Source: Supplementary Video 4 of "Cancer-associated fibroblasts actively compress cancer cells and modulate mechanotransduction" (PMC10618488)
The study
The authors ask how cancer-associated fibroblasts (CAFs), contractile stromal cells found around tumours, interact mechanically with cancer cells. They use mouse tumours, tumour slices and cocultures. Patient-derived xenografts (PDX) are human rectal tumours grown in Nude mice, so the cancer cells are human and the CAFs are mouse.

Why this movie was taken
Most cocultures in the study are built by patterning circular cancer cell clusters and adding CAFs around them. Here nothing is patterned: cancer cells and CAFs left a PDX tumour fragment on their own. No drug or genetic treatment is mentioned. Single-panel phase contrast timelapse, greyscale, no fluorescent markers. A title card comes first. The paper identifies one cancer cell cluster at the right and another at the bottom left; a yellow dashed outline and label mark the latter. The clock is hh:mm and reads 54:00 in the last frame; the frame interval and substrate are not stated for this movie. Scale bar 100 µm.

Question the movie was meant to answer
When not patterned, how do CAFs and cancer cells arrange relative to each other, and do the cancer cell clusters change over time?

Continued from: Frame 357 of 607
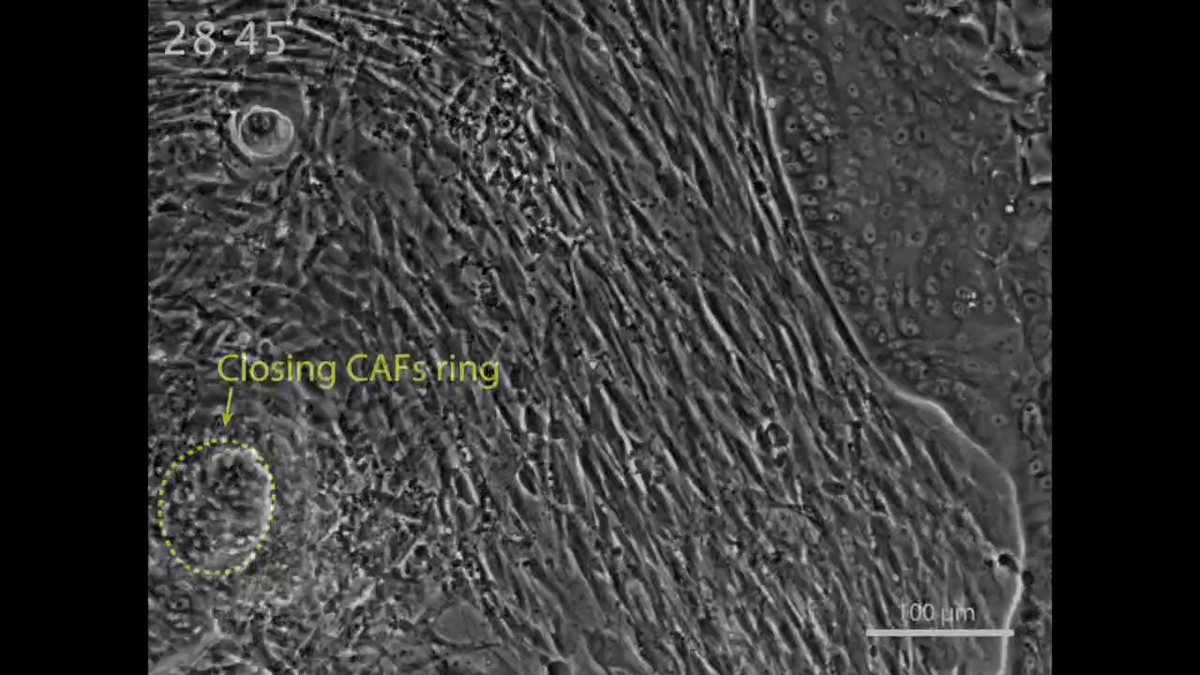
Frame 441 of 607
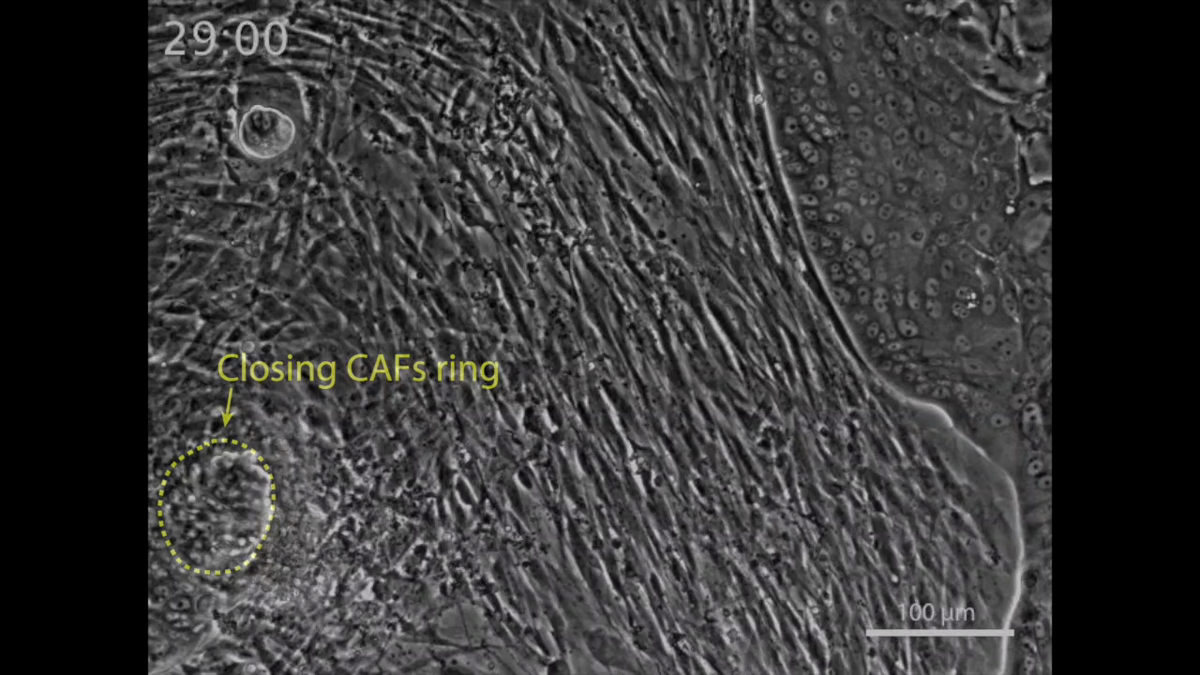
The coculture advances by only 15 minutes, because the clock holds at 28:45 and then steps to 29:00. The compacting lower-left cluster keeps its size within the outline, its dense granular interior and its sharp stroma-facing edge, and the right-hand margin and its kink stay put. That stability fits closure working over hours, through slow actomyosin tension and cell rearrangement, rather than in abrupt contractions. The CAF bundles also keep their alignment.

The last image is more sharply focused, so the small island's thinner rim and slightly smaller disc should not be read as further compaction. The sharper view does show the right-hand cancer cells more clearly as a flat sheet, with separate nuclei and nucleoli and the tightest spacing near the CAF border. Below the outlined cluster, a few cells with similar rounded nuclei lie outside the oval. They may be cancer cells not enclosed by the ring, which would make its lower side incomplete, but their identity is uncertain without markers.

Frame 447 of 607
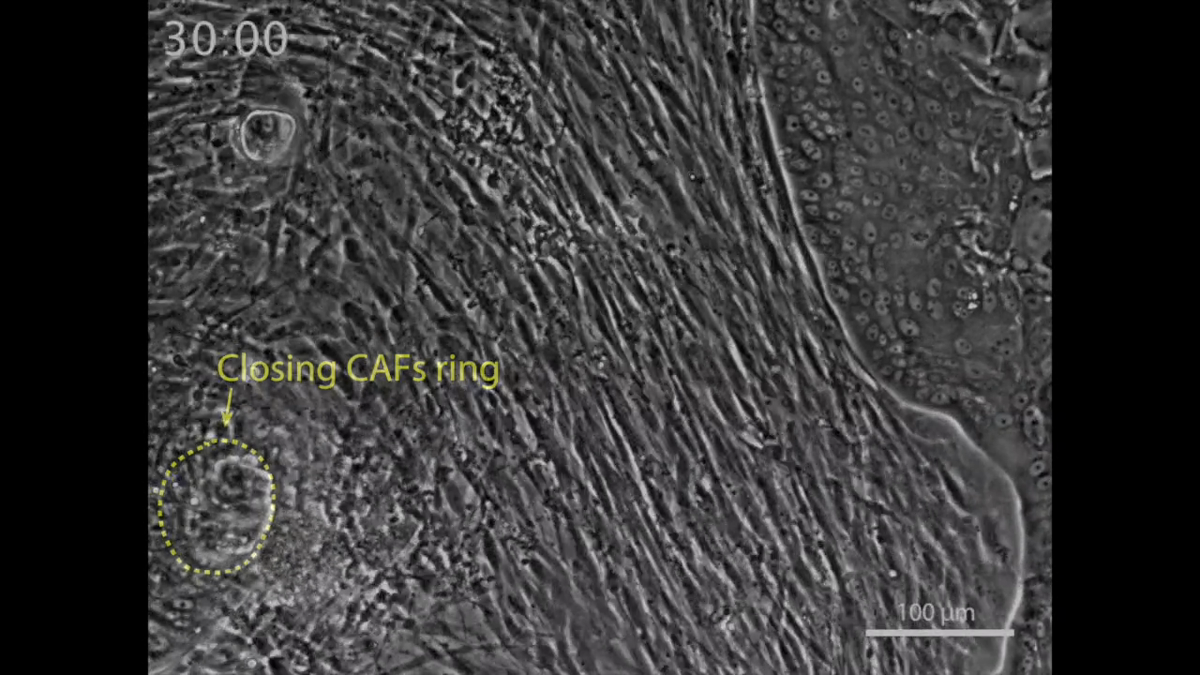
The CAFs keep moving while the borders around them hold, so the aligned stroma is a pattern maintained by motile cells rather than a fixed cable. Over this hour, the CAFs between the two smaller islands shift and change outline from view to view, but the long bundles running toward the right-hand cluster keep their direction. Contact guidance and neighbour adhesion would let individual cells slide or remodel without losing that shared order, and tension could be handed on among them.

The lower-left cluster shows no measurable shrinkage: its sharp stroma-facing edge still meets the outline. Its softer granular texture probably reflects another focus change rather than loosening. Compaction has therefore not visibly advanced in the hour since 29:00, consistent with closure taking many hours or pausing.

The small island keeps its size, though its top flattens slightly, perhaps from local pressure or edge remodelling. The right-hand margin barely moves.

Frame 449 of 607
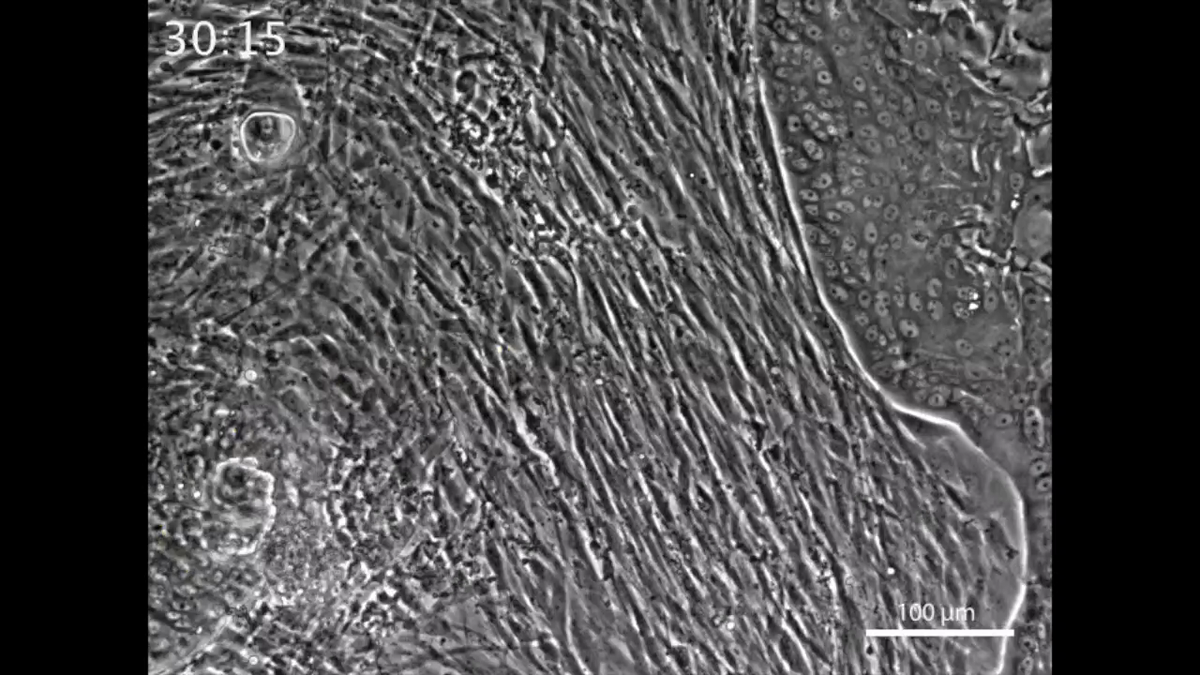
The coculture is close to mechanically steady over these 15 minutes: the lower-left cluster keeps its size, the right-hand margin and kink hold, and the CAFs keep their diagonal alignment. Closure, if it is continuing, is too slow to register here, as expected of gradual actomyosin pulling and cell rearrangement. The cluster's crisp texture has returned, which supports the earlier view that its softening was an imaging effect, not loosening.

With the outline gone, the compact cancer mass proves smaller than the annotated oval, roughly 40 by 65 µm instead of 75 by 90. Its bright, scalloped rim is clear along the upper, stroma-facing and part of the lower sides, suggesting a steep edge of bulging, crowded cells. Away from the stroma the rim fades, and cells with rounded nuclei, probably still-flat cancer cells, lie beside and below it. Compaction therefore looks lopsided, strongest toward the stroma, and a complete encircling CAF ring is still not resolved.

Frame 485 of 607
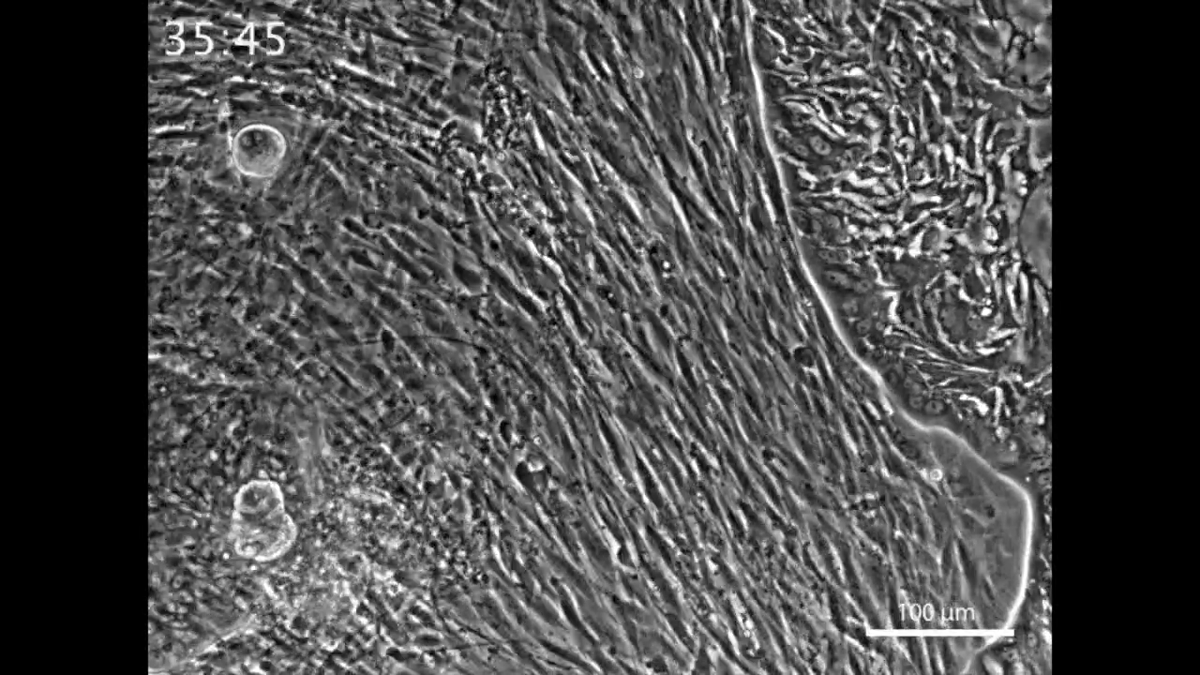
The flat interior of the right-hand cancer cluster loses its smooth, flat form. From about 32:00, bright, winding ridges spread from a small patch on its far side until, by 35:45, they cover much of the visible sheet, leaving a narrow band of flat cells with visible nuclei beside the CAF border. That border barely moves apart from reshaping at the kink, so the change is not driven by a visible inward sweep of CAFs. The sheet is probably buckling or folding under accumulated crowding or compression, though widening gaps between cells, fluid lifting the layer or cells crawling over it could look similar.

The lower-left mass rounds into two bright-rimmed lobes joined at a waist, roughly 45 by 55 µm. Its rim now runs nearly all the way around, so compaction is less one-sided than I described. The waist could mean uneven squeezing or fusion of two cell masses. The small island also becomes a smooth sphere-like disc, while the aligned CAFs persist around both.

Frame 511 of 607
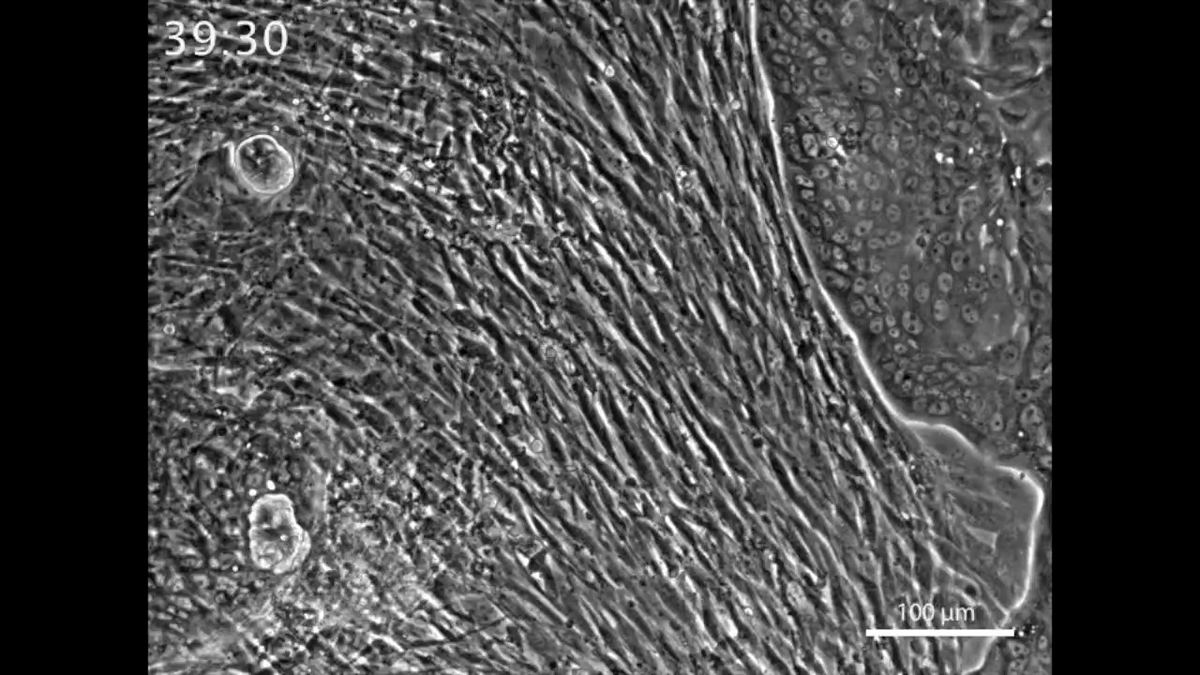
The right-hand cancer sheet recovers its flat form, so the ridged state was reversible. The ridges thin out first toward the lower border, then vanish from most of the sheet between 36:45 and 37:30, leaving a continuous layer with clear nuclei and only scattered bright remnants on its far side. Permanent folding or piling up would not clear so fast. A brief contraction of the sheet that then relaxed, or gaps between cells that reclosed, would fit. So might fluid trapped under or between cells, as in the fluid-filled domes that confluent epithelia form elsewhere (PMC10690596), although domes are rounded blisters rather than winding ridges.

The lower-left mass stays compact at about 40 by 55 µm and its waist becomes shallower, suggesting that its two lobes may be merging. A few small bright bodies beside it may be shed cells. Flat cells with round nuclei and nucleoli, like those of the original sheet, now show clearly above and beside it, in ground the sheet once occupied. They are probably cancer cells left outside the bud, so only part of the cluster has piled up. In the study's labelled coculture (Supplementary Video 3), flat labelled cancer cells likewise extend well beyond a bright-rimmed bud.

Both small masses shift roughly 10 µm, probably carried by the CAF layer. The right-hand border stays smooth, while the stromal wedge below becomes more angular, perhaps through locally uneven pulling.

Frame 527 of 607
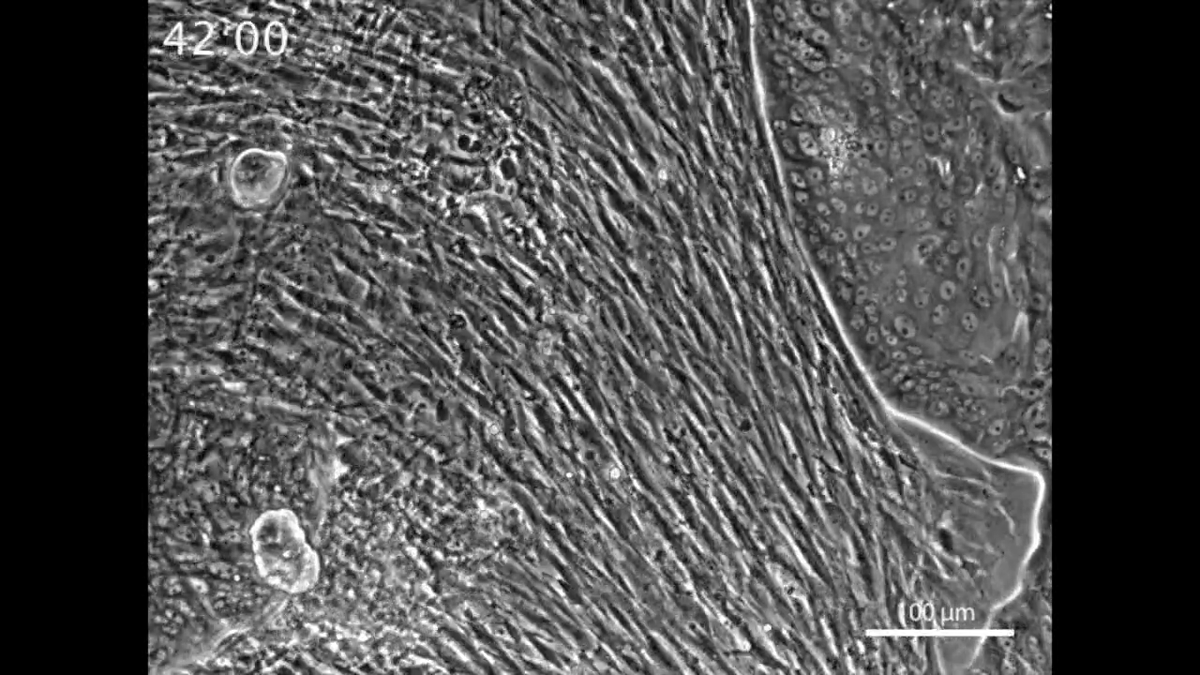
The CAF layer keeps flowing around two compact cancer masses that ride with it and no longer shrink clearly. Both small masses move roughly 10 µm in the same direction while the corner of the stromal wedge stays nearly fixed, so stage drift does not explain it and the surrounding CAFs probably carry them. The lower-left mass keeps two distinct lobes with a clear waist, which weakens my earlier reading that they were merging.

At the right-hand cluster, the wavy upper edge of the wedge pulls into a nearly straight line by 42:00, as expected of tension along the interface. The kink and the wedge's far side shift toward the stroma by about 10 µm, so this epithelium gains some ground while its border tightens.

Its sheet stays flat, with fewer bright remnants, but a granular patch near the upper margin spreads, perhaps from blebbing or dying cells. CAFs keep their diagonal order except where two streams meet near the upper stroma, where rounded cells and gaps become clearer, probably an alignment mismatch.

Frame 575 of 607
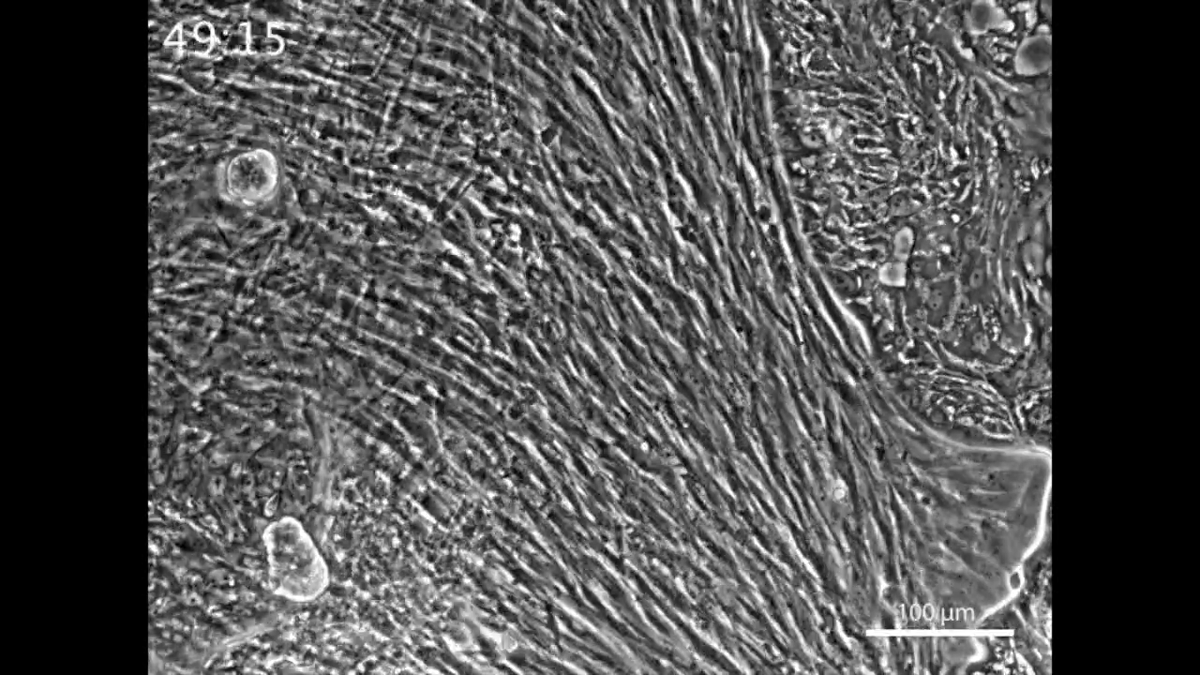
The right-hand cancer sheet enters a second ridged episode, which strengthens the case for a recurring change. Ridges build gradually from about 43:15, fill the upper interior by about 46:00 and then hold there, while the lower part near the stromal wedge is still roughening at 49:15. They again come close to the CAF border, but the sheet roughens less strongly than in the first episode. Smooth, rounded bodies also appear among the ridges, perhaps fluid-filled blisters or large blebs. Contraction of the sheet, fluid building up, junction loosening or dying cells remain possible.

The CAFs press modestly into this epithelium: the upper margin recedes by roughly 5 µm and the wedge corner advances by 10–15 µm, mostly late. As the margin's bright rim fades, its edge probably loses steepness, weakening evidence for a persistently raised border.

Longer, curved CAF bundles now cross much of the earlier mismatch zone. The lower-left mass keeps its size, but its waist shallows into one rounded outline, so its lobes may be merging after all; the small island rounds further.

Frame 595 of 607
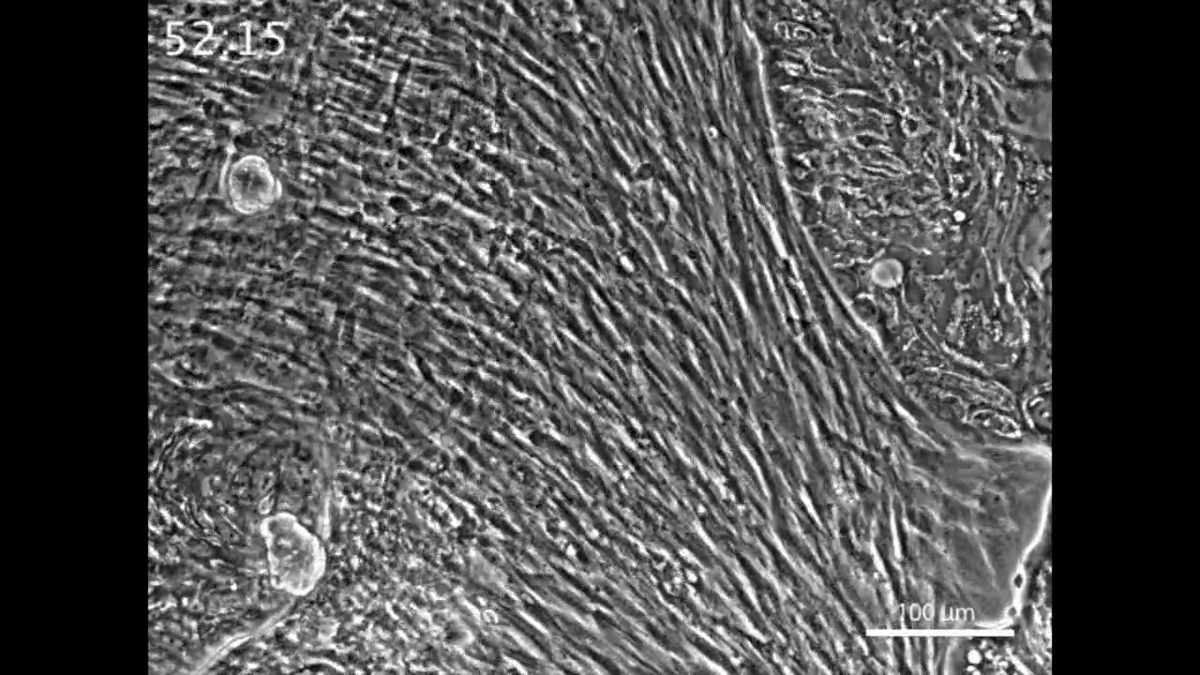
The right-hand cancer sheet stays in its second ridged state: its roughness neither falls nor clearly rises over these three hours. Small flat patches with nuclei shift within it, and ridges persist in both the upper interior and the part beside the wedge. The first episode cleared from most of the sheet in under two hours, so this one is more lasting, and nothing yet shows that it will reverse. A two-lobed smooth body within the sheet rounds into one by about 50:15 and then shrinks slightly, as a fluid-filled blister or large bleb might. The border with the CAFs barely moves, so holding the ridged state needs no visible CAF advance.

Beside the lower-left mass, long strands above and below become clearer and appear to meet its stroma-facing side, and nearby cells form curved arcs. These could be CAFs or matrix cables carrying tension to the mass, but they do not resolve a complete ring, and the mass keeps its size. The small island becomes more lobed, perhaps by cell bulging or blebbing, and moves a few µm further toward the mass. CAFs shift individually while keeping their diagonal order.

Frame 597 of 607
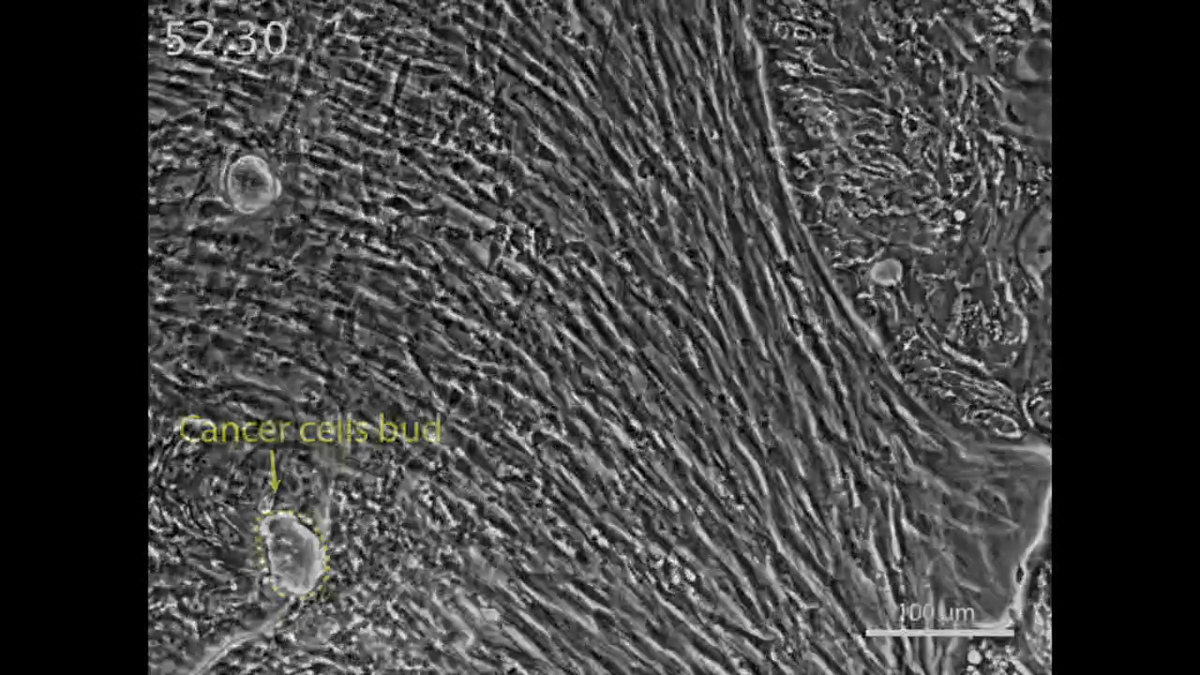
Part of the lower-left cancer cluster now forms a compact, rounded mass, which the authors label a bud. If the CAFs squeezed them inward, cohesive cells with little room to spread would pile up and probably bulge upward, turning part of a flat sheet into a three-dimensional mass. The steep, bright rim fits that reading, but phase contrast cannot confirm height, and epithelial self-contraction could produce the same form. The bud is not the whole cluster: flat cells with round nuclei, probably cancer cells, still lie around it.

Over these 15 minutes the bud keeps its size, about 40 by 55 µm, and a strand still meets its lower end. The new outline is much smaller than the one at 28:45, but that earlier oval also took in cells around the mass. Most of the inward movement came before about 29:00, with mainly rounding and lobe changes since.

The small island's lobes smooth into a disc, so its lobing was transient or focus-dependent. The CAF alignment and the right-hand border hold steady.

